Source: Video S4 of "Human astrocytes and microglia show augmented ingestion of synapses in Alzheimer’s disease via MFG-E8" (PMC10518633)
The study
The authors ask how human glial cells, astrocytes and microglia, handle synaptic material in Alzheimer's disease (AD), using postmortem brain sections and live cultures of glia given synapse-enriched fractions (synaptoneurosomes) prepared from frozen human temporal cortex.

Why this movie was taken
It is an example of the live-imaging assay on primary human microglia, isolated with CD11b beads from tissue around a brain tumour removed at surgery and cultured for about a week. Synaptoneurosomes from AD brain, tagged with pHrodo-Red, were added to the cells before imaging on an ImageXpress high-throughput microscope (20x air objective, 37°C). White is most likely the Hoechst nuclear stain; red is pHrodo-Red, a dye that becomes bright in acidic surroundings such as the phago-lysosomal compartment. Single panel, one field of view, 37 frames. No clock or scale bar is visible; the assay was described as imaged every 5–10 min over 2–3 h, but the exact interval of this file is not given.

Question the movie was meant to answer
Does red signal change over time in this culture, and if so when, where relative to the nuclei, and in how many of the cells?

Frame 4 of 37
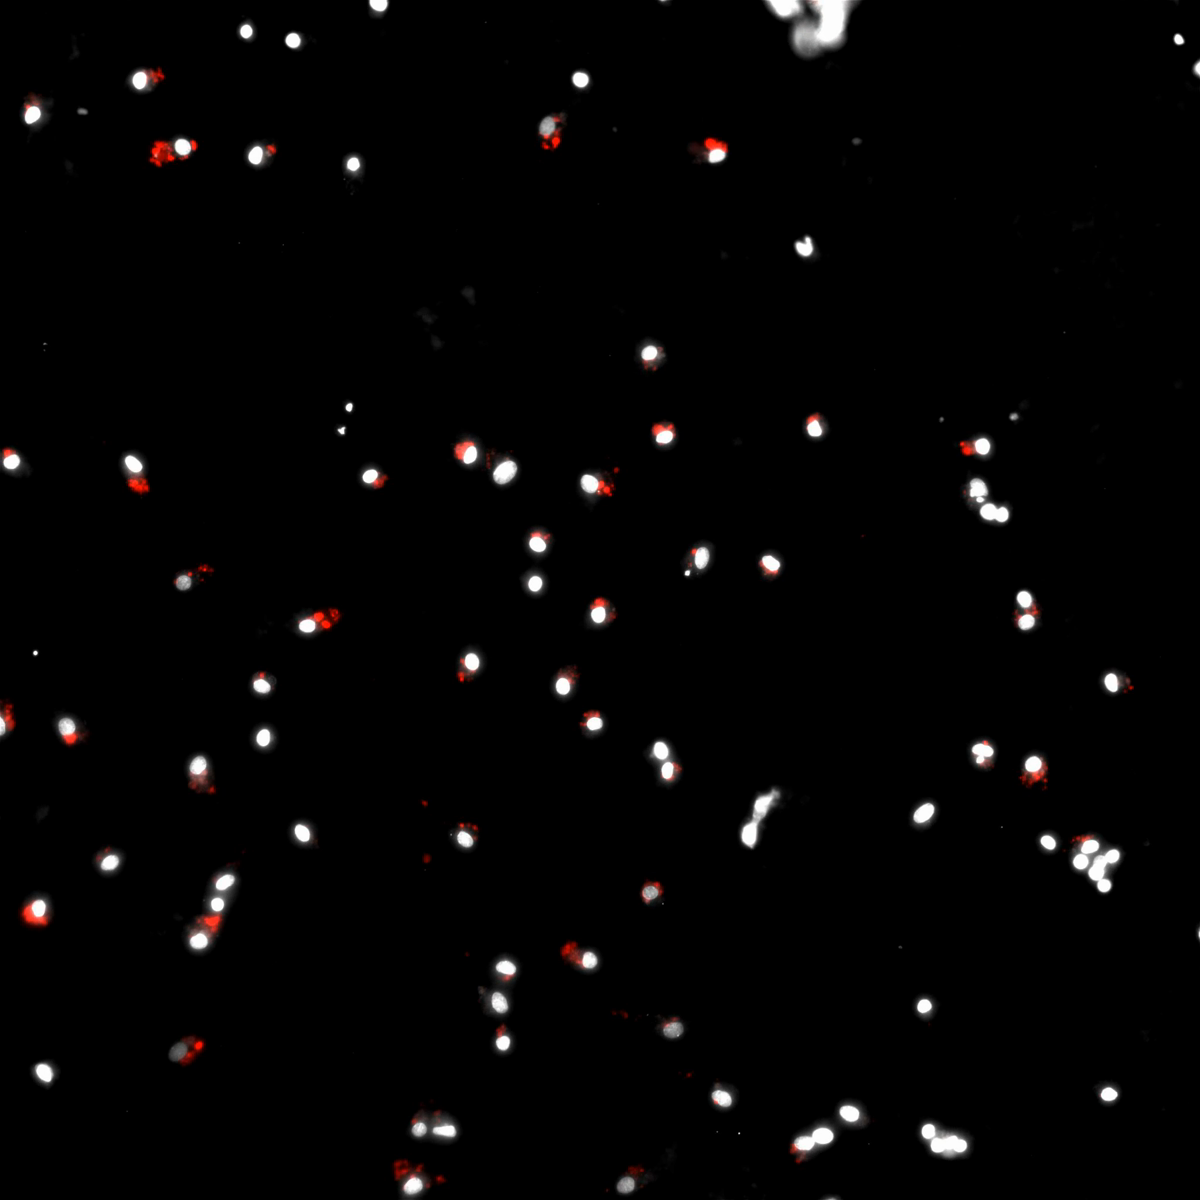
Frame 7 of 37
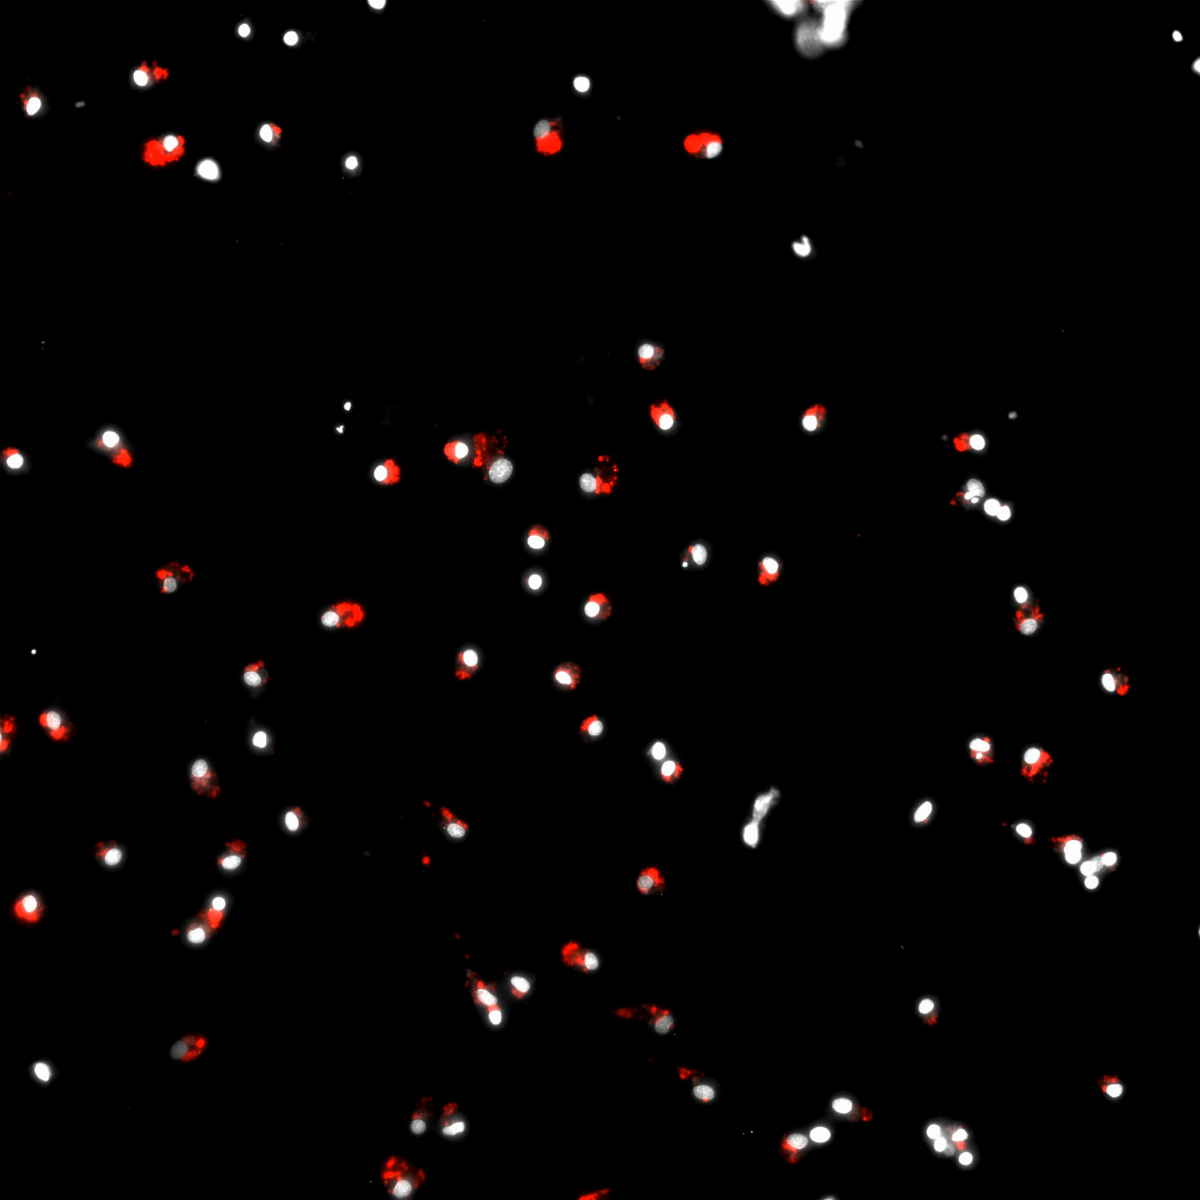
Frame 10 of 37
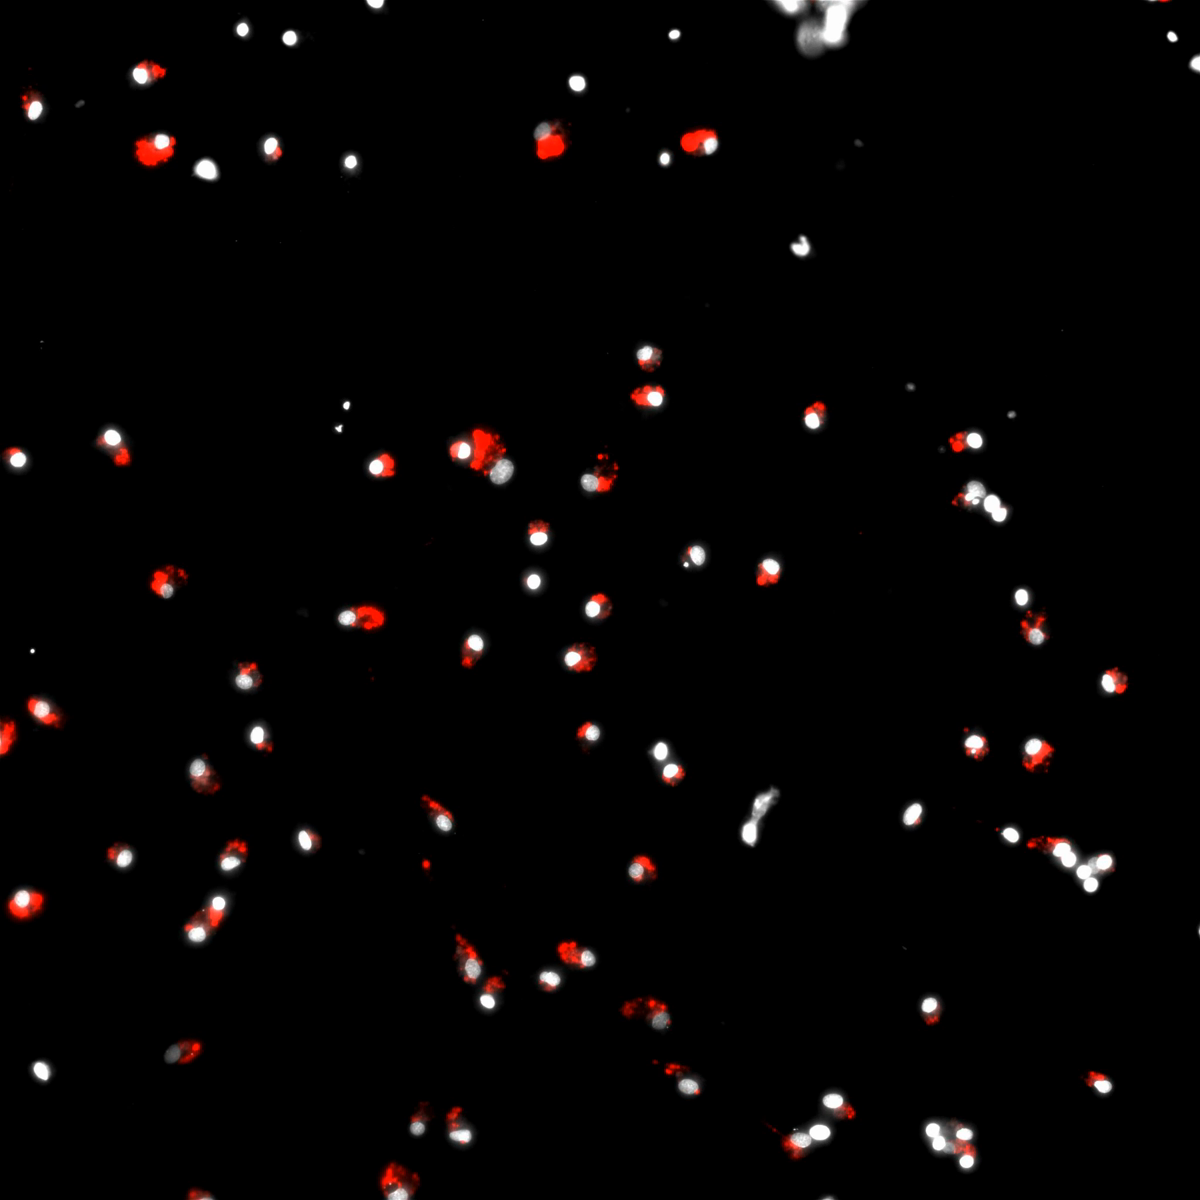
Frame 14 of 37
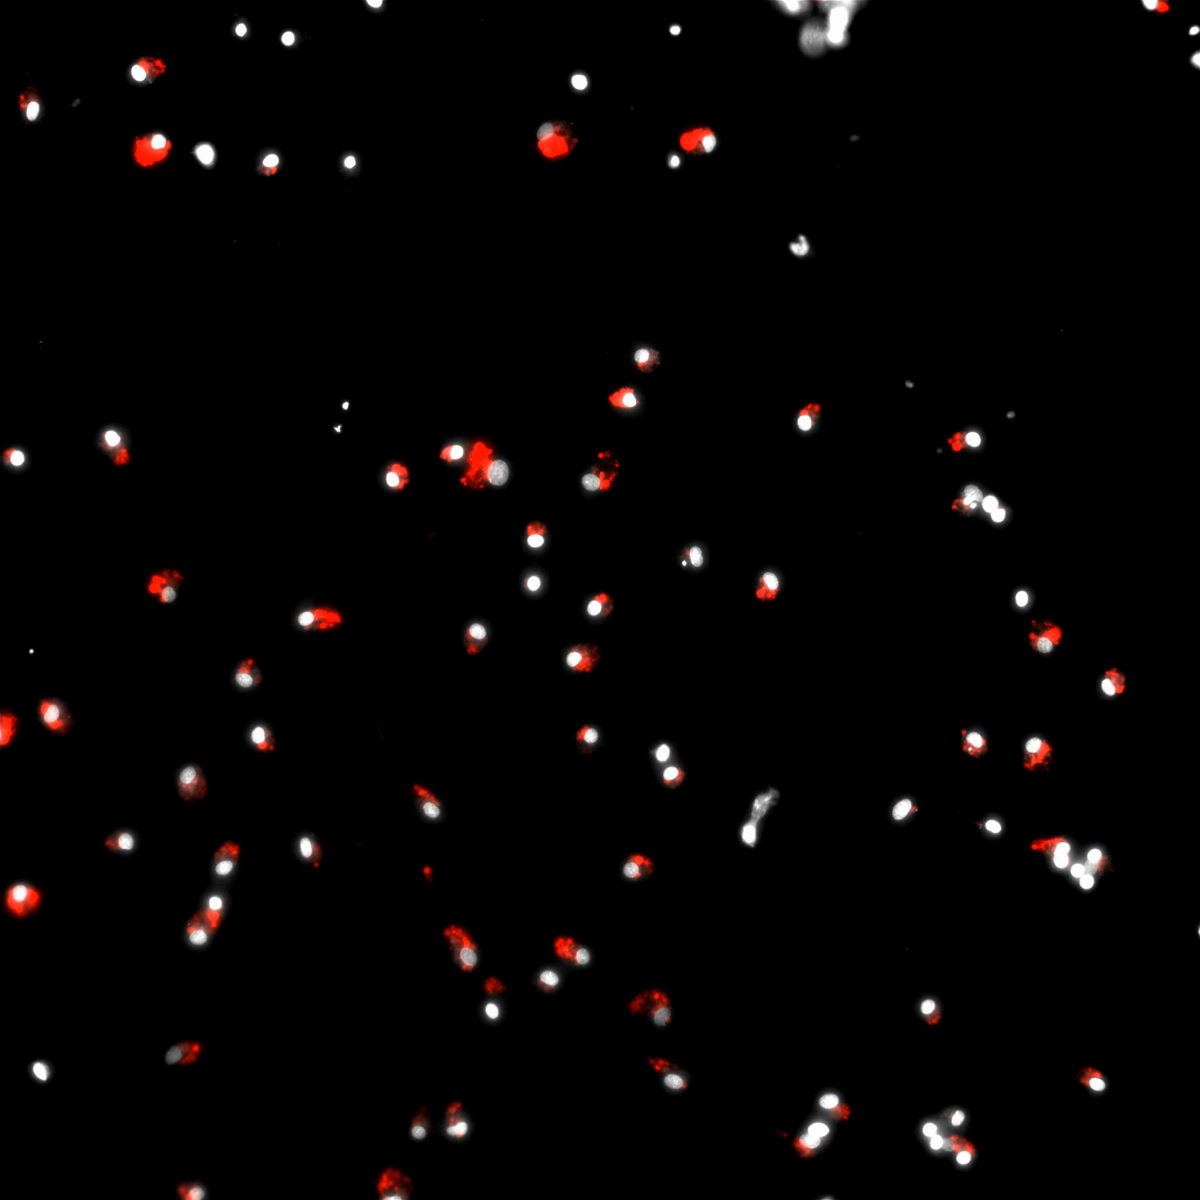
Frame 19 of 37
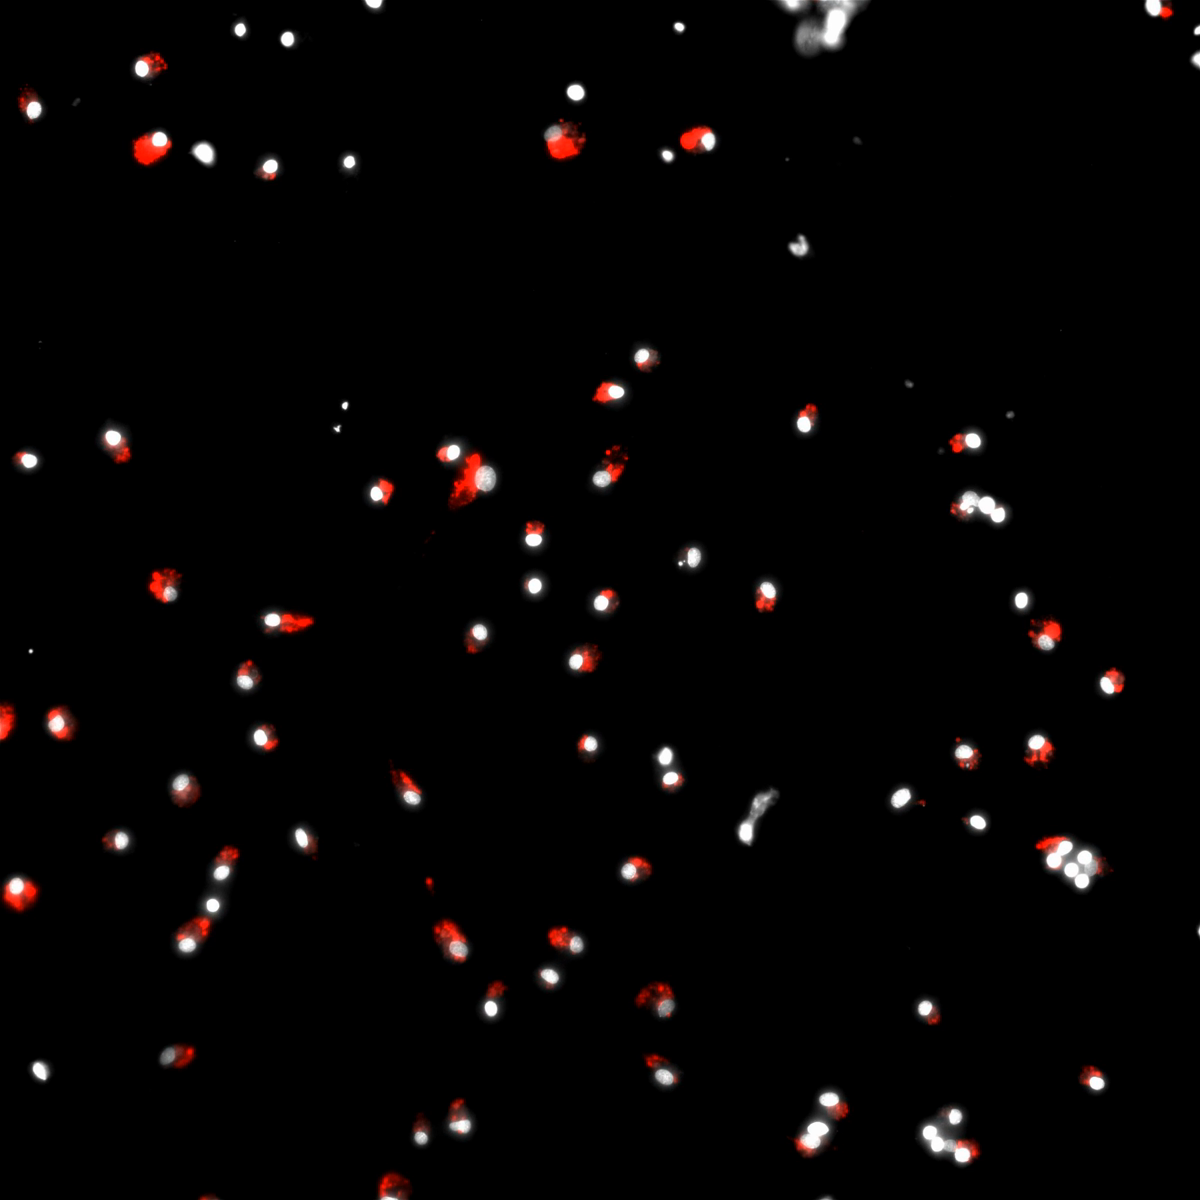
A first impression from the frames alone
An acidified punctum with no nucleus sits nearly still, then drifts to and merges with a cell other than the one first beside it. Seen: the punctum is visible from about frame 4, with a second one nearer the first cell, whose trail soon reaches that second punctum. The remaining punctum holds its place until around frames 10-12, then moves slowly and more quickly toward a different loaded cell that also approaches; a thin granular link appears around frames 22-25 and is withdrawn by about frame 29. Established: pHrodo needs an acidic surrounding, usually a sealed compartment. Inference: either the second cell held it in a very thin process all along and reeled it in, or a detached acidic fragment was left by one cell and collected by another. The latter would be cargo exchange through shed cytoplasm.

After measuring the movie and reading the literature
Distant red speck drawn into a microglia
One lone red speck far from any nucleus brightens where it sits and is then drawn into the lower of two nearby microglia, most likely because that cell took the material up in a long extension the movie cannot show and pulled it in.

The deciding test, a membrane label, cannot be run, and the nearest substitute came out against: the gap between punctum and lower cell holds no red in frame 9 and almost none in 12-16. Red reports acidified cargo, not membrane, so this weakens the process account without refuting it. Everything below concerns one punctum.

The observation holds. The punctum is absent in frame 3, appears in frame 4 at (426,858), stays almost still until frame 9, then moves 32 px toward the lower cell by frame 22 and merges over frames 23-28. Drift runs the other way in y. Most of the closing distance is the lower cell advancing. The upper cell, first beside it, takes up a different punctum and leaves.

Three things seen favour cargo held by the lower cell. Two fainter specks lie between, and all four objects fit a line within 1.7 px; two random spots would do so in 0.4-1.6% of trials, a test chosen after seeing the picture. A tail on the lower-cell side appears at frame 10, before the reported link. And the punctum brightens in step with the field, which suggests acidification in place rather than a loaded fragment dropped by the upper cell.

Isolated puncta in this field are generally drawn in: 6 of 6 that were ever at least 25 px from the nuclear mask ended in red touching a nucleus; of all 11 usable tracks, 10 did and 1 near a cell faded. That does not show who owned them. In the companion microglia movie, a long process is visible in DIC before any cargo; a red punctum lights up at its edge and moves about 45 px toward the loaded body after drift is removed, but has not merged by the last frame. That is one example, in other cells.

I hold retrieval along an unseen process at about 80%. A shed fragment collected by a neighbour is not excluded; I give it about 7-8%.

The paper does not discuss this in the parts read. Figures 5, 6, S4 and S5 score loaded cells or show end points; 5C appears to crop this field just above the punctum. Uptake at a branch tip followed by transport to the soma is described in zebrafish microglia (PMC9674339). What remains new is only the setting: cultured human microglia and human synaptic material.

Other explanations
1. Acidic fragment left by the upper cell and collected by the lower one: about 8%. For: the upper cell was nearer at first; no red in the gap at frame 9. Against: nothing red leaves the upper cell toward it; it was not red before frame 4 and then tripled in brightness; beads and tail point to the lower cell. A fragment of the lower cell itself, cut off and later recovered, is a variant: about 4%; the empty gap at frame 9 cannot exclude it.
2. Bridge or nanotube between the two cells: about 4%. Against: the side away from the lower cell is at background and no trail from the upper cell reaches this punctum. A red-free tube would be invisible.
3. Loose dye aggregate pushed or caught on contact: about 3%. Against: tripled brightness in step with cells, and it moved while 50-100 px from the lower cell's red front.
4. Drift, focus or display artefact: about 1%. Against: motion opposite in y to drift. Background changes over frames 1-3, so the exact onset is uncertain.

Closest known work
Nearest: PMC9674339 (opened by passages): zebrafish microglia in vivo form phagosomes at the tip of long extensions (average 20 um) and transport them to the cell body. Same: remote uptake and delivery to the soma. Differs: fish, dying neurons, labelled membrane. Left as new: only the setting (cultured human microglia, human AD synaptic material), and with the process unseen.
PMC8527836 (opened by passages): microglia pass alpha-synuclein through thin connections; a supplementary legend says cargo is shuffled back into the soma when it cannot be shared. Differs: they show cell-to-cell transfer, which is not shown here.
PMC5964317 (abstract only): microglia nibble presynaptic material in slices.
PMC6750930 (abstract only): macrophages leave membrane particles behind when filopodia retract, but about 30 nm.
PMC12274743 (abstract only): pHrodo-synaptosome uptake protocol, mouse microglia.

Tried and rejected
Drift as the cause (wrong direction in y; for mmc4, a check: drift explains about 8-14 of 29 px in x and at most 6 of 48 px in y). A trail from the upper cell to this punctum (it reaches another). A continuous red link throughout (absent at frame 9). Census: 13 tracks of 4 or more detections; one at the image edge and one still present at the last frame were left out; of the other 11, 10 ended in red touching a nucleus and 1, at (1043,780), did not (dimmed out or went below threshold). Only 6 were ever at least 25 px from the nuclear mask. Two of those 6 belong to the same lower cell, so events are not all independent. The track near (413,550) is the large cell's trail. Checks failed with code errors. Microns left out: the Figure 5C bar implies about 0.3 um/px and nuclei of only about 5 um, so I do not trust the scale.

